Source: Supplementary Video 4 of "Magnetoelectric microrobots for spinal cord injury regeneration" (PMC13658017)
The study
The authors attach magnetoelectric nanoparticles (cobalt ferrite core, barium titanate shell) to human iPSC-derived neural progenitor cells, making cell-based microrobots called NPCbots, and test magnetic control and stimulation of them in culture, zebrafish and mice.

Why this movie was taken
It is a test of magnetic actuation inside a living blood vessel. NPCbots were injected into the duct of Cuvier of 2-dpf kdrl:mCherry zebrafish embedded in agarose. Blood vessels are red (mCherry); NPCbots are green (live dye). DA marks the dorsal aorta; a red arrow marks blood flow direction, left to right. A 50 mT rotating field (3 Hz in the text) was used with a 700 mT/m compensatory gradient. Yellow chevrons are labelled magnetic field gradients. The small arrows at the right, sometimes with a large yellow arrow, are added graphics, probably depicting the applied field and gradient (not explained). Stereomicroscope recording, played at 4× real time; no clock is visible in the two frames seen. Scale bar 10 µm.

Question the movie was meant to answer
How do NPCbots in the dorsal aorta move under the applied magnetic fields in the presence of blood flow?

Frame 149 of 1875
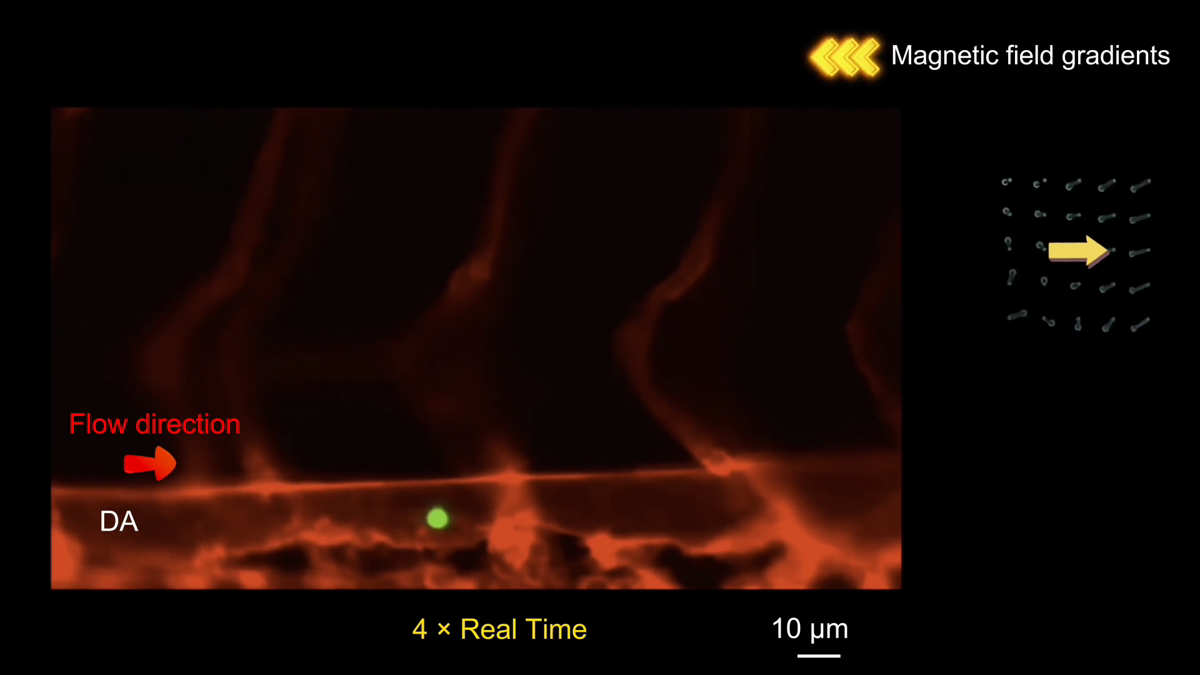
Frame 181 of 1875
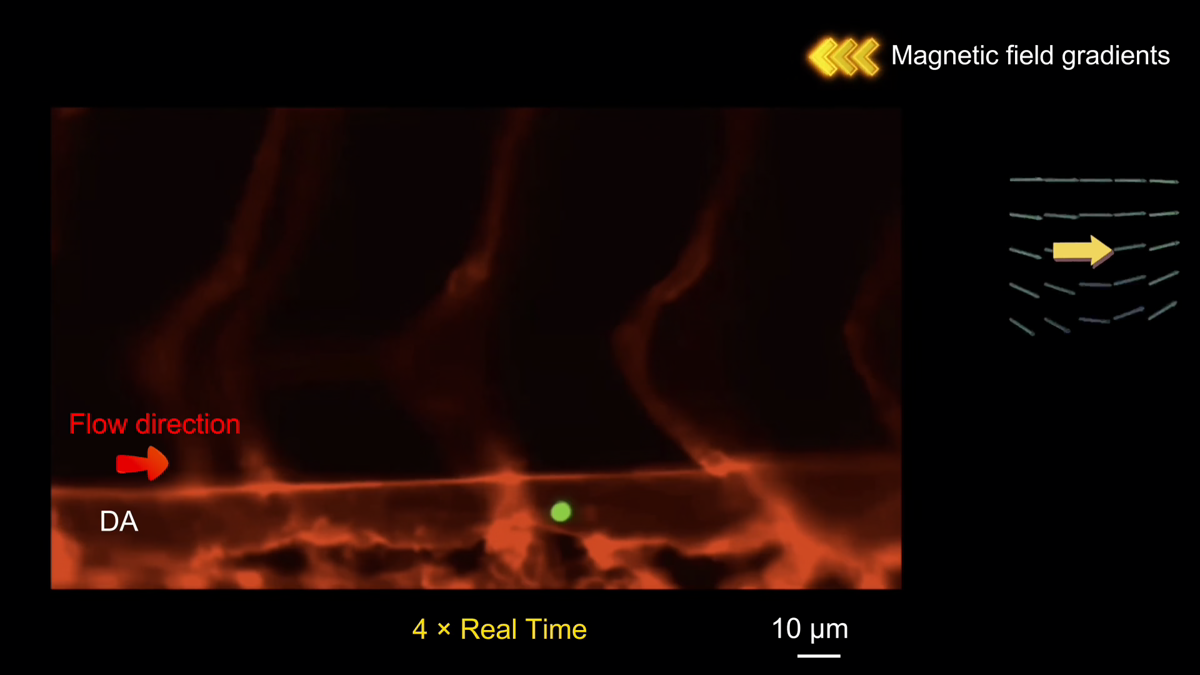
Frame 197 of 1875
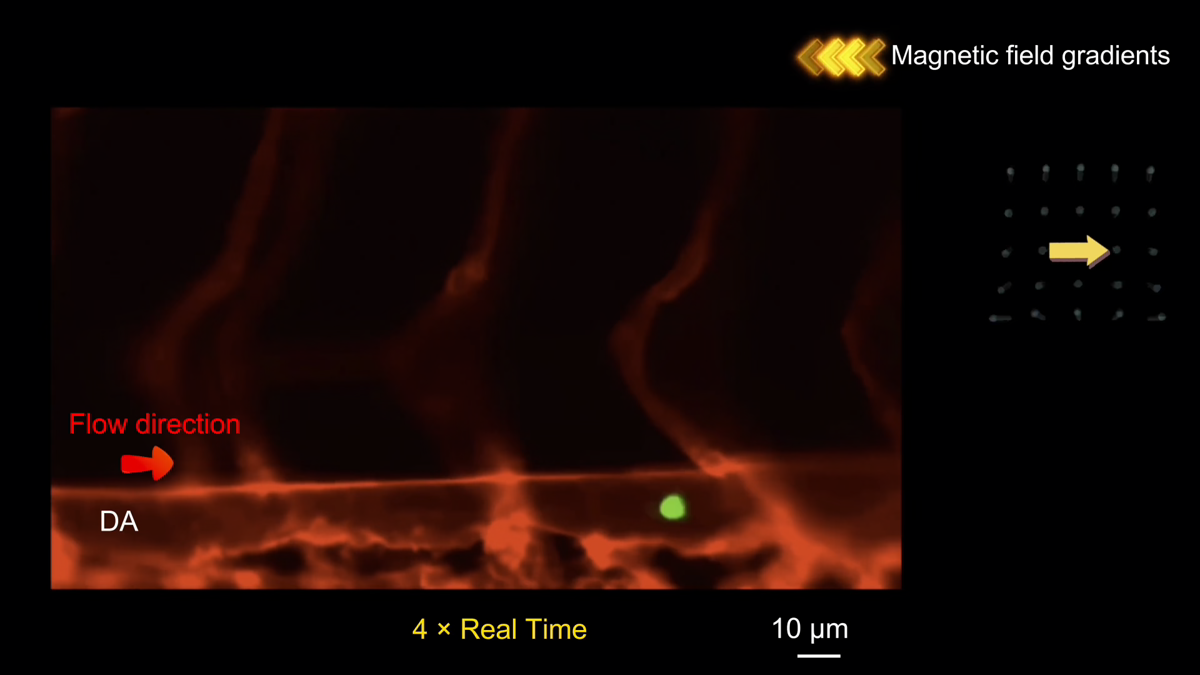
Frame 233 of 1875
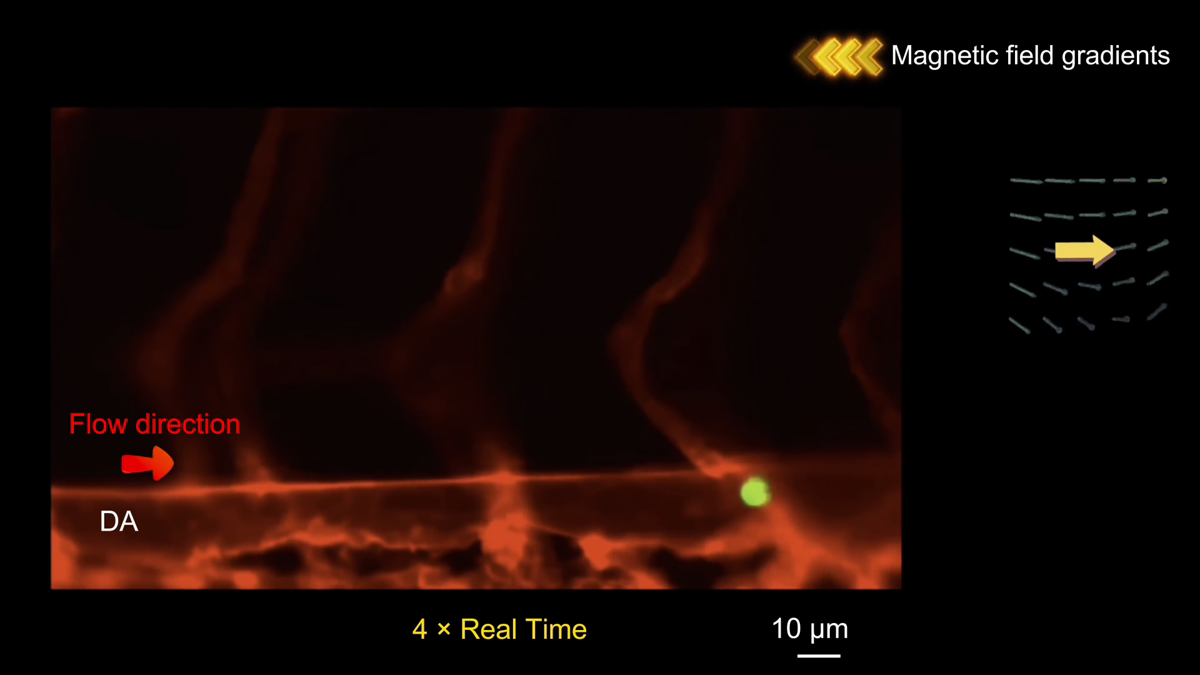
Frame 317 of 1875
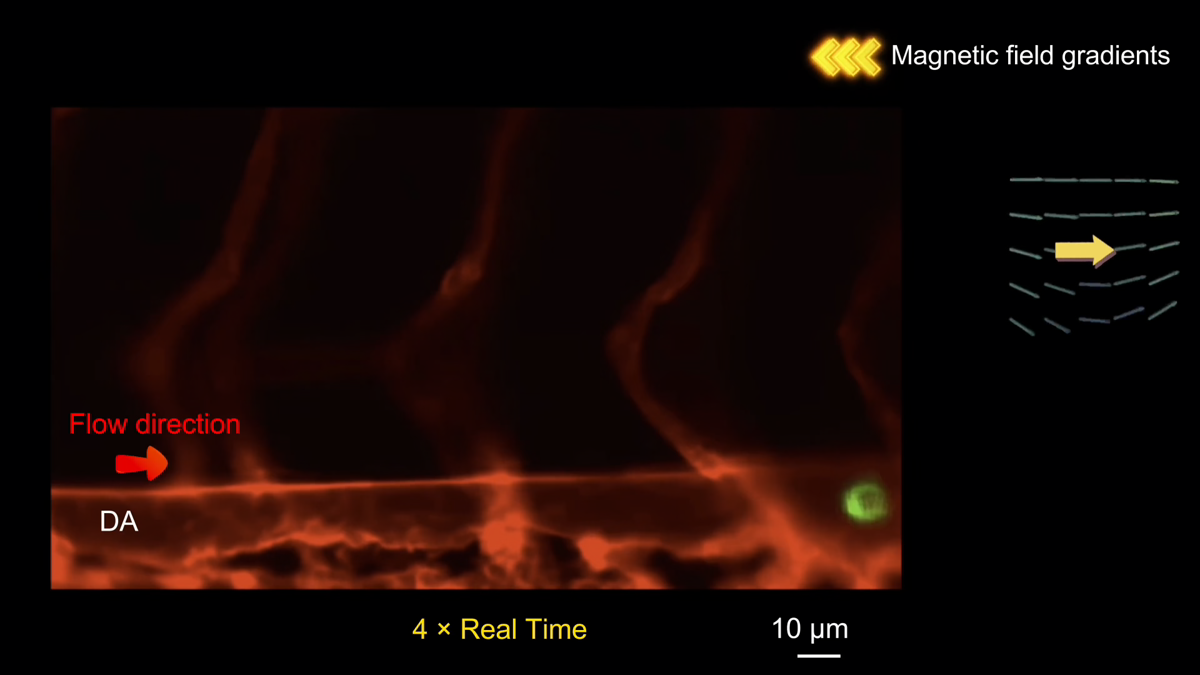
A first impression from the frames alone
Tailward and upstream runs both slow with each repeat, and the tailward advantage disappears. Frames: I read the cell's position in panels about 53 frames apart (10 µm bar about 18 panel pixels). Tailward runs cover about 58-72, then 37-42, then 17-24 panel pixels per interval. Upstream runs cover about 27-43, then 13-30, then 19-33. Inference: if each run is magnetic drive plus a steady blood component, half the difference between directions falls from about 14 to 7 to near zero or slightly upstream. The direction-reversing drive roughly halves over the same runs. The notes treat each run separately and do not report this trend. It fits fading blood flow (heart slowing, stasis or obstruction) together with weakening drive (particle loss, stickier contact with endothelium, or changed field settings). It also predicts the late upstream drift of the lumen contents. The drawn gradient stays the same throughout. Early samples are few and uneven.

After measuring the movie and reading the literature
Cell robot slows; first downstream trip stands apart
One magnetically driven cell shuttling in a fish embryo's aorta was clearly fast on only the first of three downstream trips and slower later, so this single movie cannot separate a boost from blood flow from simple slowing with time.

A neural progenitor cell coated with magnetic particles is driven back and forth six times in the aorta of one 2-day zebrafish embryo. The first reader saw both directions slow and the tailward advantage vanish, and read this as fading blood flow plus weakening drive. The deciding tests (blood speed, coil logs, a field-off interval, reversed order) cannot be run on this material, and the paper's own velocity plot could not be opened.

I tracked the cell against a vessel root, because the tissue creeps and the picture jumps at refocusing points. In time order, median speeds were 3.11 (tailward), 1.40 (upstream), 1.72, 0.97, 0.88 and 0.92 pixels per frame. Tailward speed fell in three of three successive runs. Upstream speed fell once, borderline, then stayed level. The first run stands apart: 7 of its 13 steps exceed all 86 later ones.

The cause is less clear. Each tailward run preceded its paired upstream run, so simple slowing with time would mimic a shrinking tailward advantage. Three of five consecutive opposite pairs do not differ; two do, the first tailward run against the first upstream run and the second against the second. Slowing alone beats constant drive plus constant flow in five of five run summaries. Against that, letting a flow term decay too lowers the misfit in five of five, and a flow burst confined to the first run beats plain slowing in three of five. Without the first run, almost no flow term is needed. Six runs cannot settle this. I favour general slowing only modestly, about 45%.

Whatever the flow term, it is small: roughly 1 µm/s if the file runs at 25 frames per second, against about 390 µm/s for normal 2-day aortic blood. Ordinary flow is not carrying this cell. A failing heart during the movie is not shown.

After the final drawn reversal, two of two visible bots made little upstream progress for about 115 frames, then set off together. The drawn arrows may not record actual drive. Field changes, wall contact, depth and particle loss remain untested. A single bot in PBS did not slow, but its field and surface differ.

The paper says peaks near 8 µm/s occurred with the flow and probably reflect added blood velocity, and that they were not consistently maintained. Here the exceptional speeds come from one of three tailward runs. Bead rollers that stall on endothelium are known in vitro. What is left is a caution about one cell in one fish.

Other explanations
1. Early flow assistance that faded, with weakening drive (reader's view), about 30%. For: R1's stop-start excess; R2>L2; decaying-flow fits have the lower residuals in 5 of 5 summaries. Against: L1=R2, L2=R3, R3=L3. The largest implied term, about 0.9 px/frame (about 1.3 µm/s if 25 fps at 4x), is roughly 300 times below published mean 2-dpf aortic blood speed, 387-394 µm/s, so ordinary flow is not carrying the cell; wall shelter or near-stopped circulation would be needed.
2. Altered field or gradient between runs as sole cause, about 15%. For: synchronous late start of 2 of 2 bots after the drawn reversal. Against: nothing logged either way.
3. Editing or playback artefact, about 10%. For: visible jumps; file frame rate unknown; the paper's 600 s against about 300 s if 25 fps at 4x. Against: similar update cadence; tissue drift is not faster in R1.
Possible mechanisms of slowing, not separated: wall contact, depth (the cell becomes a blurred ring at times), particle loss. Vertical confinement is unlikely at 3 Hz: published rollers lost only about 10% at 20 Hz.

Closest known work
Nearest opened outside paper: PMC8020797 (passages): spherical magnetic microrollers slow, stall or stick on vessel-like topography and endothelial nuclei. Same: impaired rolling near endothelium. Differs: beads in vitro, no decline over repeated runs reported in the passages read.
PMC13658017 (source, passages): same cell type and vessel; direction difference attributed to flow; what is left is that it comes from one run of six and fades.
PMC9586970 (opened, passages): confinement slows spherical rollers at 180 Hz, about 10% at 20 Hz; not a time effect.
PMC9598615 (opened, passages): normal 2-dpf aortic blood speed; no robots.
PMC1955438 (opened, passages): pulsatile aortic velocimetry; no robots.
PMC13054206 (not opened, listing only): liquid-metal rolling and upstream motion.

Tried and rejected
Early green thresholds picked up overlay text and lost the cell in R1; replaced by a colour mask. Phase correlation under-read slow drift; vessel-root landmark used. AICc with six points is dominated by its penalty; residuals are reported for five summaries, with and without R1. Tissue drift was rejected as the cause (too small). The reader's late upstream drift of lumen contents was not measured. Absolute speeds assume 25 fps.

